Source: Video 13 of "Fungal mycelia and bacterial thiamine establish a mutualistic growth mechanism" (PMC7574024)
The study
The authors grow the filamentous fungus Aspergillus nidulans together with the bacterium Bacillus subtilis, film both on agar and in soil, and test how the two affect each other's spread and growth.

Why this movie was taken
It is a control for a "soil-sandwich" experiment. A square of agar carrying the fungus and bacteria together (right) and a new square of agar (left) are placed a few millimetres apart. In the main experiment the gap is filled with soil particles; here no soil was added. B. subtilis carries a green fluorescent protein (ZsGreen in the paper; the printed channel label reads EGFP). The fungus has no colour and is seen in transmitted light (DIC, grey). The view is one wide strip with visible vertical seams. One frame every 30 min, about 48 h in total; the printed clock appears to restart after 24 h, since the last frame reads 23:30. Scale bar 1,000 µm.

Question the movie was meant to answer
With no soil in the gap, what do the fungus and the bacteria each do over time, and where?

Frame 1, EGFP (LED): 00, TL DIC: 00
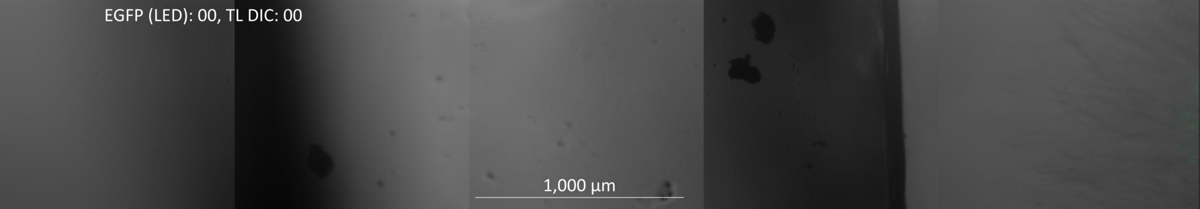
The system is a fungus and a bacterium sharing one agar block, faced with an empty gap they must cross to reach fresh medium. *A. nidulans* grows as hyphae, tubes that extend only at their tips, where vesicles deliver membrane and wall material while turgor pushes the tip forward; branches behind the front fill in the colony. Drawing on cytoplasm and nutrients from behind, hyphae can in principle bridge air. *B. subtilis* cells divide and can swim or swarm, but only within a liquid film. In other fungal–bacterial pairs, the water film along hyphae serves as a road for motile bacteria (PMC5780524). This control asks what each partner does when the gap offers no soil surfaces or pore water.

At the start the fungus is already established on its block: faint, fine hyphae run roughly toward the gap in a staggered front, the leading ones about 0.4 mm short of the agar edge and others about 0.7 mm. The margin itself is still bare. ZsGreen shows only as weak flecks among the hyphae at the far colony side, about 1.3 mm behind the edge, so dense bacteria have not reached this region; sparse cells could go undetected. The gap, nearly 3 mm wide, holds a few dark particles but no recognisable hyphae, and the new agar looks uncolonised.

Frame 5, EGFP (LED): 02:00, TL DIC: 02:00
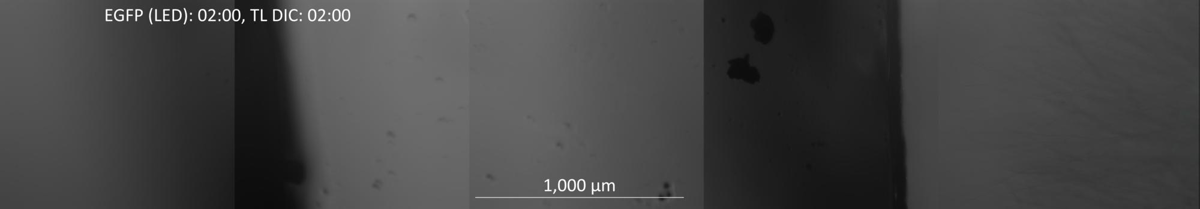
*A. nidulans* is advancing across its own block toward the edge, while neither organism has started crossing. The leading hyphae move from about 0.4 mm to less than 0.3 mm short of the agar edge, and ground that was bare at the start fills with fine gap-directed filaments, as expected when tips extend at the front and branches follow. The gap shows no recognisable hyphae and the new agar still looks uncolonised. The weak ZsGreen flecks at the far colony side fade rather than spread, so there is no sign yet of dense *B. subtilis* moving toward the margin.

The physical setting changes too. The dark border beside the new agar sharpens and retreats from the gap by roughly 0.1–0.2 mm, and a particle at that border shifts with it. This is probably the agar edge shrinking, or its liquid meniscus pulling back, as water evaporates; it is not growth. If so, the gap is becoming slightly wider and drier, which would hinder swimming bacteria more than hyphae.

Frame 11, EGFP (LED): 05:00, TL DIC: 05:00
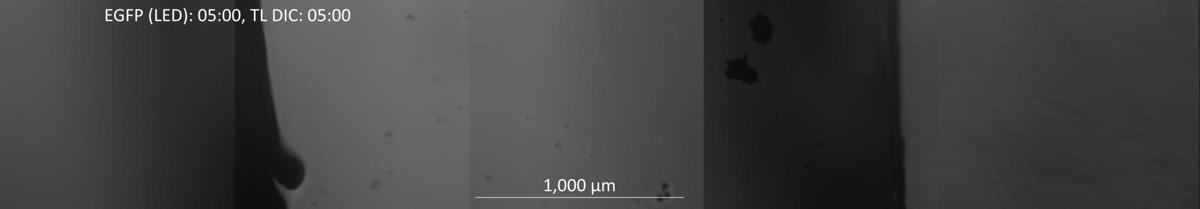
*A. nidulans* reaches the edge of its block by about 04:00–05:00. Individual tips cross the last bare strip at roughly 0.1 mm per hour, and the ground between the old front and the margin is now threaded with fine hyphae, so the fungus has arrived at the gap well before any dense bacteria. At one place a thin line is probably the first hypha projecting past the edge, from about 04:30; elsewhere the gap is still empty. No ZsGreen population builds up at the source margin, in the gap or on the new agar, and the weak flecks at the far colony side disappear, although scattered *B. subtilis* cells remain possible.

The new agar's border withdraws by roughly another 0.1 mm, mostly before about 04:00, then nearly stops. A rounded body at the border now stays put while the edge recedes around it, as expected if liquid clings to it. This fits a draining or evaporating meniscus settling toward a stable shape, although shrinking agar and a focus change could contribute. If liquid is withdrawing, bacteria have less film to swim through.

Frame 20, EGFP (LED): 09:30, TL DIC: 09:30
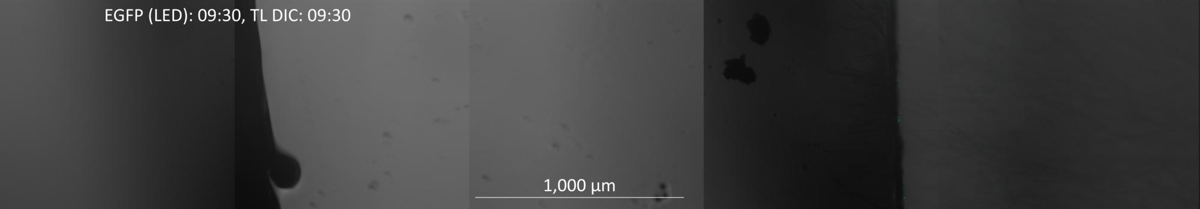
*A. nidulans* has left the agar and is growing out into the empty gap. A fringe of hyphae emerges along nearly the whole visible edge from about 06:00, and by 09:30 the longest tips reach about 0.35 mm beyond it, extending at roughly 0.05–0.06 mm per hour. The hyphae fan out, fork and can be traced back to the block, so they are tip-growing extensions of the colony, presumably fed from behind. Crossing has begun, without soil to climb on, but most of the 3 mm gap is still clear and the new agar looks uncolonised.

*B. subtilis* shows its first probable foothold at the block's edge: ZsGreen flecks sit on the margin from about 05:30, and a very weak haze appears over the hyphal zone behind it from about 09:00. Bacteria are reaching detectable density, either by moving through the liquid film along hyphae or by dividing from sparse cells already present. The new hyphae in the gap carry no detectable ZsGreen, so the fungus leads and the bacteria stay where the agar holds liquid. The block darkens while mid-gap brightness stays constant, which favours a thickening mat over drifting illumination.

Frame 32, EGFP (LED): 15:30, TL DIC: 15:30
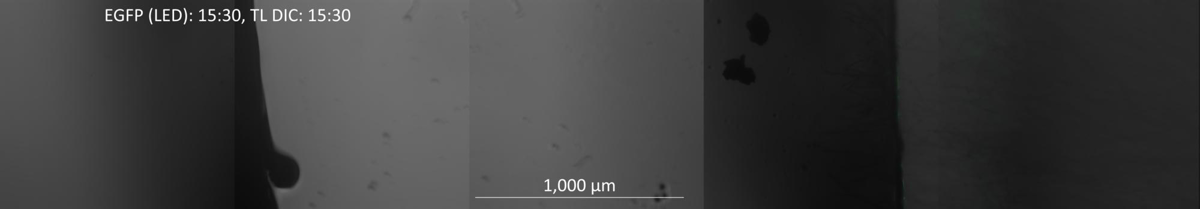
The fungal fringe in the gap stops lengthening and starts to fill in. Its longest *A. nidulans* tips stay about 0.35 mm beyond the edge after about 10:30, while the fringe behind them thickens with branches and, by 15:30, carries the first small dark knobs. These may be young conidiophores, the spore-bearing stalks that *A. nidulans* hyphae raise after a period of vegetative growth (PMC10253035). The halt suggests that unsupported hyphae run short of water or supply from the block, though tips leaving the focal plane could look the same.

Filaments also appear in mid-gap, about 2 mm from the source edge: one lengthens beside a particle from about 11:30 and a second enters view by 13:30 and begins to turn. Their tip-led growth suggests hyphae, but their origin lies outside the view.

*B. subtilis* holds and modestly builds its foothold on the source block. Weak ZsGreen flecks recur along the margin, a faint haze persists about 0.4 mm behind it, and a faint patch lies only about 0.04 mm past the edge by 15:30. The signal is too weak to show movement along individual hyphae. The new agar shows no ZsGreen or recognisable hyphae.

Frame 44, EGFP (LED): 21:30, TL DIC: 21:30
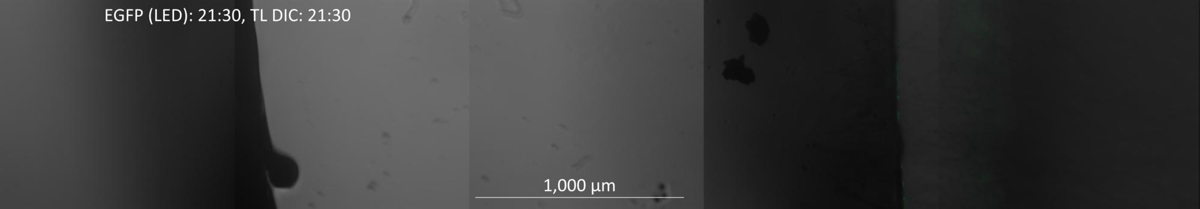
In the gap, *A. nidulans* appears to be switching from spreading to sporulating. The fringe stays about 0.35 mm long, but the dark knobs on it enlarge and multiply into compact heads, the larger ones tens of micrometres across. Their growth at fixed sites 0.1–0.3 mm from the edge fits conidiophores building spore heads, although the resolution cannot show stalks and spores separately. In mid-gap the second filament turns and closes into a loop by about 19:30, advancing at roughly 0.02–0.03 mm per hour; a growing, curving tip favours a hypha over debris, though its link to a colony is out of view.

*B. subtilis* is consolidating where it already had a foothold, on the source block, and is not spreading into the gap. ZsGreen flecks recur at fixed spots along much of the visible margin, and the patch about 0.4 mm behind it strengthens only slightly. Persistence in the same places favours bacteria dividing in, or held by, pockets of liquid among the hyphae and at the agar edge over an advancing swarm. Neither the fringe heads nor the mid-gap filaments carry visible ZsGreen, and the new agar still looks uncolonised.

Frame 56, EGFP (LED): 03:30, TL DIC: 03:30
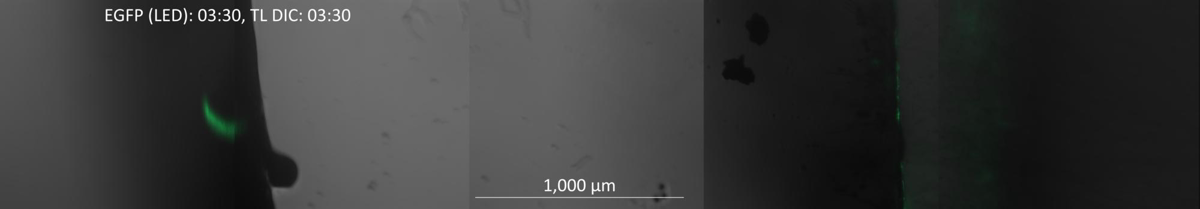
*B. subtilis* now probably has a growing population at the new agar, across the soil-free gap. A ZsGreen arc about 0.2 mm long, a little behind the agar's border, is barely detectable at 22:30, clear by 23:30, and brightens steadily through the clock restart to 03:30. It keeps its shape and almost its place, so the bacteria are more likely dividing there than still streaming in. The curve may follow a liquid contact line or a dip in the agar that confines them; its blur suggests it lies out of focus.

No fluorescent trail or continuous hypha spans the gap, so the route is unknown: the founders may have crossed in a thin film or along unseen hyphae, or been carried over during setup.

On the source block, the marginal flecks and the patch behind them brighten severalfold, as expected from continuing division. A ZsGreen spot also appears from about 01:30 on the fungal fringe, about 0.1 mm beyond the edge, and brightens in place: bacteria have begun to use the first stretch of hyphae in the gap. *A. nidulans* adds no length to that fringe, but its dark, probably spore-bearing heads keep thickening, and the mid-gap filaments lengthen and loop.

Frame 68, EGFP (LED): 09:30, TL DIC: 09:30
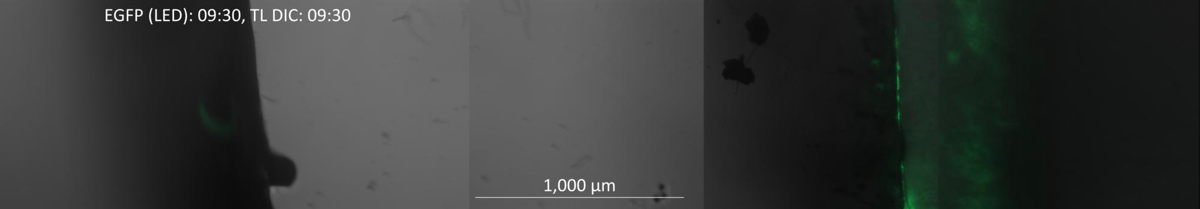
*A. nidulans* now probably shows itself on the far side of the gap. A hair-like filament emerges from the new agar's border at about 03:30–04:30 and lengthens to nearly 0.1 mm by 09:30, and the border near the rounded body becomes fuzzy, as if more tips were surfacing. Steady lengthening favours a hypha over debris; whether it crossed unseen or grew from a stray spore is not shown. On the source side, a blurred line appears beside the dark particles after 07:30, about 0.7 mm into the gap and beyond the fringe, possibly an aerial hypha.

*B. subtilis* expands mainly on the source block. ZsGreen brightens along the margin, and the patchy haze behind it strengthens and extends, roughly doubling every three hours, partly filling the zone between patch and edge. Spread through many fixed sites fits division in moist pockets of the hyphal mat. Two ZsGreen spots now sit on the fringe about 0.1 mm beyond the margin and brighten without moving outward.

The population inferred at the new agar does not take hold: its arc peaks around 04:30, then loses most of its signal in place without spreading. ZsGreen is generally stable, so dispersal, lysis or focus drift is likelier than simple growth arrest.

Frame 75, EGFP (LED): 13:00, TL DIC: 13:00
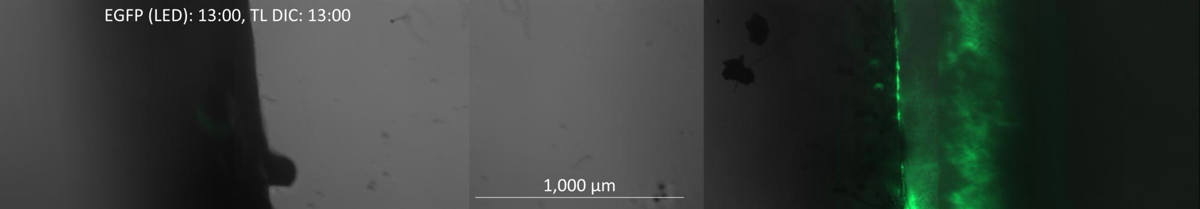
*B. subtilis* is multiplying strongly on the source block, mostly within ground it already held. ZsGreen there rises without a pause, more than doubling between 09:30 and 13:00. The band 0.2–0.5 mm behind the margin thickens into dense clumps that keep their positions, as expected from division in moist pockets, perhaps the start of a matrix-bound biofilm; incoming swimmers could still contribute. Nearer the edge a diffuse sheet fills in; its straight inner side is an image seam, not a biological border. Fine curved lines appear there from about 12:00; they could be *A. nidulans* hyphae or bacterial chains.

A little of this growth extends onto the fungal fringe. One ZsGreen spot 0.1 mm beyond the margin brightens about threefold, and a third, faint spot appears after about 10:30 beside a dark fungal head 0.17 mm out. Bacteria are therefore growing on hyphae in the gap, but only close to the block, where liquid could still reach them.

At the new agar the arc fades almost to background, while the hair at the border keeps lengthening slowly and pale oblique streaks develop just inside it, possibly fungal mat. The line beside the dark particles lengthens by about 0.2 mm, which suggests an aerial *A. nidulans* hypha, although movement into focus could contribute.

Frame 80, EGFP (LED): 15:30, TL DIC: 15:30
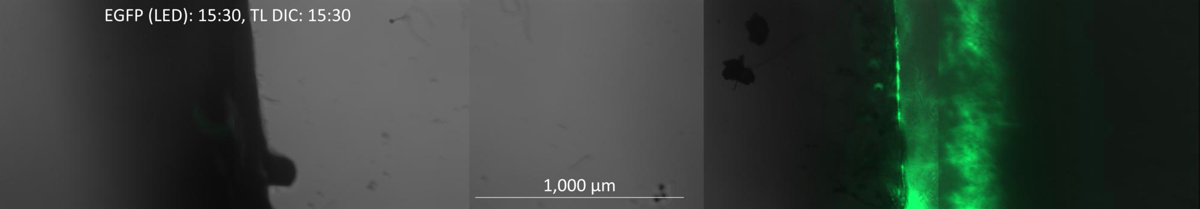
*B. subtilis* keeps multiplying in place on the source block rather than advancing. The clumps 0.2–0.5 mm behind the margin keep their outlines while their ZsGreen rises steadily by about half, as expected from cells dividing within fixed moist pockets or an early biofilm. The sheet nearer the edge brightens a little faster, and a weaker glow builds beyond its brightest part, so bacteria may be starting to spread along the margin, although light scattered from the dense cells could add to this. The clumps look streaky, as if bacteria were packed among hyphae, but the blur prevents confirming that arrangement.

The marginal flecks brighten as well. On the fringe in the gap, the brightest ZsGreen spot peaks at about 14:30 and the one beside a dark fungal head strengthens, but none lies farther than about 0.2 mm from the edge. Strong growth on the source block is still not translating into deep gap invasion.

At the new agar the bacterial arc stays faint. *A. nidulans* probably continues to grow there: the hair at the border reaches about 0.1 mm, and a new filament enters view in the gap about 0.3 mm in front of that border by 15:30. No continuous hypha spans the gap.

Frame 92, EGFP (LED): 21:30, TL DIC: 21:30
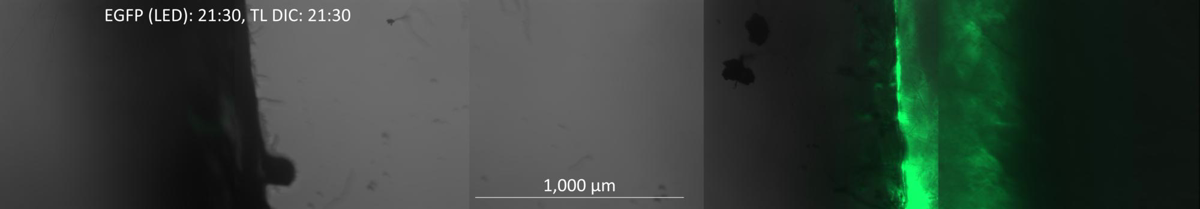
*A. nidulans* activity at the new agar becomes conspicuous. More hair-like projections emerge along the border from about 17:30–18:30 and even on the rounded body, the first hair grows past 0.1 mm, and the filament in the gap 0.3–0.4 mm in front of the border lengthens by roughly 0.03 mm per hour. These are probably hyphae spreading over and off the fresh block, from an unseen crossing or from stray spores, and they carry no visible ZsGreen. The bacterial arc there stays faint.

On the source block, *B. subtilis* stops increasing. The sheet beside the margin brightens until about 18:30, and one marginal fleck thickens into a patch, then both level off. The clumps behind peak near 18:00 and soften into a weaker haze, losing about a third of their ZsGreen by 21:30. Most of the edge's rise precedes this loss, so the timing gives little support to cells moving from clumps to edge. Lysis, sporulation or the mat rising out of focus are likelier; the sheet's fine lines stay sharp, but it belongs to a separately imaged tile, so a focus change limited to the clump tile remains possible.

In the gap, the brightest ZsGreen spot fades while the one beside a dark fungal head keeps brightening, still within 0.2 mm of the edge.

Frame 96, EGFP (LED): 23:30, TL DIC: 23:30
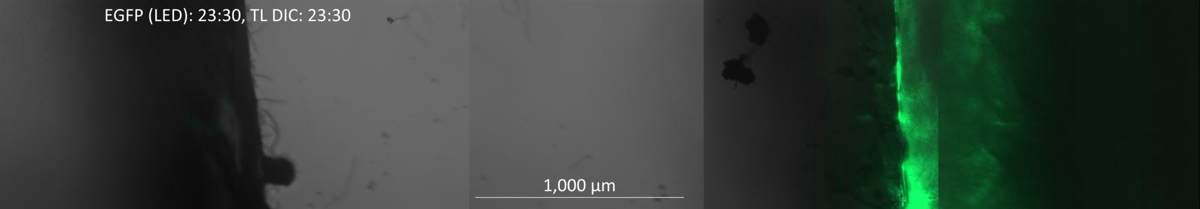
*A. nidulans* is probably growing vigorously at the new agar's border: the hair-like projections lengthen, the longest to about 0.14 mm, and beside the rounded body a curved filament extends by roughly 0.1–0.2 mm after 21:30, bending back into a loop by 23:30. The filament lying in the gap in front of the border also keeps extending. Progressive lengthening while the border hardly moves favours tip growth over a drying artefact. The border filaments seem rooted in the block, and no continuous hypha spans the gap, so an unseen crossing and stray spores both remain possible. They carry no detectable ZsGreen, and the bacterial arc nearby stays faint.

On the source block, *B. subtilis* has stopped visibly expanding. The clumps behind the margin keep fading, while the edge sheet and its dense patches dim only slightly. Nutrient depletion, sporulation or lysis could explain the loss, and a focus change in that tile could exaggerate it. On the fungal fringe the ZsGreen spots hold or dim and none lies deeper than about 0.2 mm into the gap. Without soil, dense bacteria therefore end the movie on the source side, while the fungus has a short fringe with dark, probably spore-bearing heads there and probable hyphae in mid-gap and at the new agar.

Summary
*A. nidulans* extends by hyphal tips and can grow through air, whereas *B. subtilis* needs liquid films to swim. Times below are elapsed hours, adding 24 h after the clock restart.

At the start, hyphae occupy the source block to within about 0.4–0.7 mm of its edge and dense bacteria are absent. The new agar's border recedes over the first hours, probably as liquid drains or evaporates, leaving a gap of about 3 mm. Hyphae reach the edge by 4–5 h, emerge into the gap from about 6 h and form a fringe about 0.35 mm long by 9.5–10.5 h. The fringe then stops lengthening and, from about 15 h, bears dark heads that are probably conidiophores. Filaments also grow in mid-gap from about 11.5 h.

ZsGreen flecks mark bacteria at the source margin from about 5.5 h, with a weak haze behind from 9 h. Their signal rises clearly after about 24 h, roughly doubling every three hours, and forms clumps 0.2–0.5 mm behind the margin and a sheet beside it. A few spots grow on the fungal fringe from about 25.5 h. After about 42 h the clumps fade while the sheet largely persists.

At the new agar, a ZsGreen arc appears at 22.5 h, peaks near 28.5 h and fades without spreading. A hair-like filament, probably a hypha, emerges there at about 28 h; many more follow from about 42 h and lengthen until 47.5 h.

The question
Without soil, the fungus enters the gap first and the bacteria largely stay behind. Hyphae traceable to the source block cover only the first 0.35 mm (first-day 09:30); filaments in mid-gap and at the new agar are probably hyphae too, but no continuous hypha is seen across. Bacteria accumulate at and behind the source margin, with a few spots 0.1–0.2 mm out on the fungal fringe, and no dense population spans the gap (second-day 13:00 and 23:30). The arc at second-day 03:30 suggests a few bacteria reached the new agar, but they established no visible lasting colony. In the paper's soil-filled movie with both partners (Video 11), ZsGreen spreads through the soil and the new agar glows by the end, so soil probably helps bacteria follow the fungus. In the soil movie without the fungus (Video 12), ZsGreen also lines the source edge but stays close to it, so edge accumulation needs no hyphae.

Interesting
1. The arc brightens and then fades in place. It could be a transient founder population that dispersed, lysed or drifted out of focus, or even a scattered-light artefact. Confidence that bacteria were there is moderate. Z-stacks, a viability dye and plating of the new agar would test this.

2. The fungal fringe halts at about 0.35 mm and develops dark heads, and bacteria on it stay within 0.2 mm of the block. Air exposure may favour sporulation over extension, and liquid along the hyphae may run out with distance. Confidence in the halt is high within the visible focal plane, and in conidiophores moderate. Higher magnification, a conidiation reporter and controlled humidity would test this.

3. The clumps dim after about 42 h while the neighbouring sheet persists. Cells may have sporulated, lysed or moved, but the sheet's rise mostly precedes the dimming, and a seam separates the two regions, so focus could differ between tiles. Sporulation and matrix reporters, with Z-stacks, would distinguish these options.

4. The filaments at the new agar carry no detectable ZsGreen. If they are hyphae that crossed, they may lack a continuous water film able to carry bacteria; if they grew from stray spores, they say nothing about transport. Confidence that they are hyphae is fairly high, but their origin is unknown. A fluorescent fungal strain and a spore-free control block would test this.

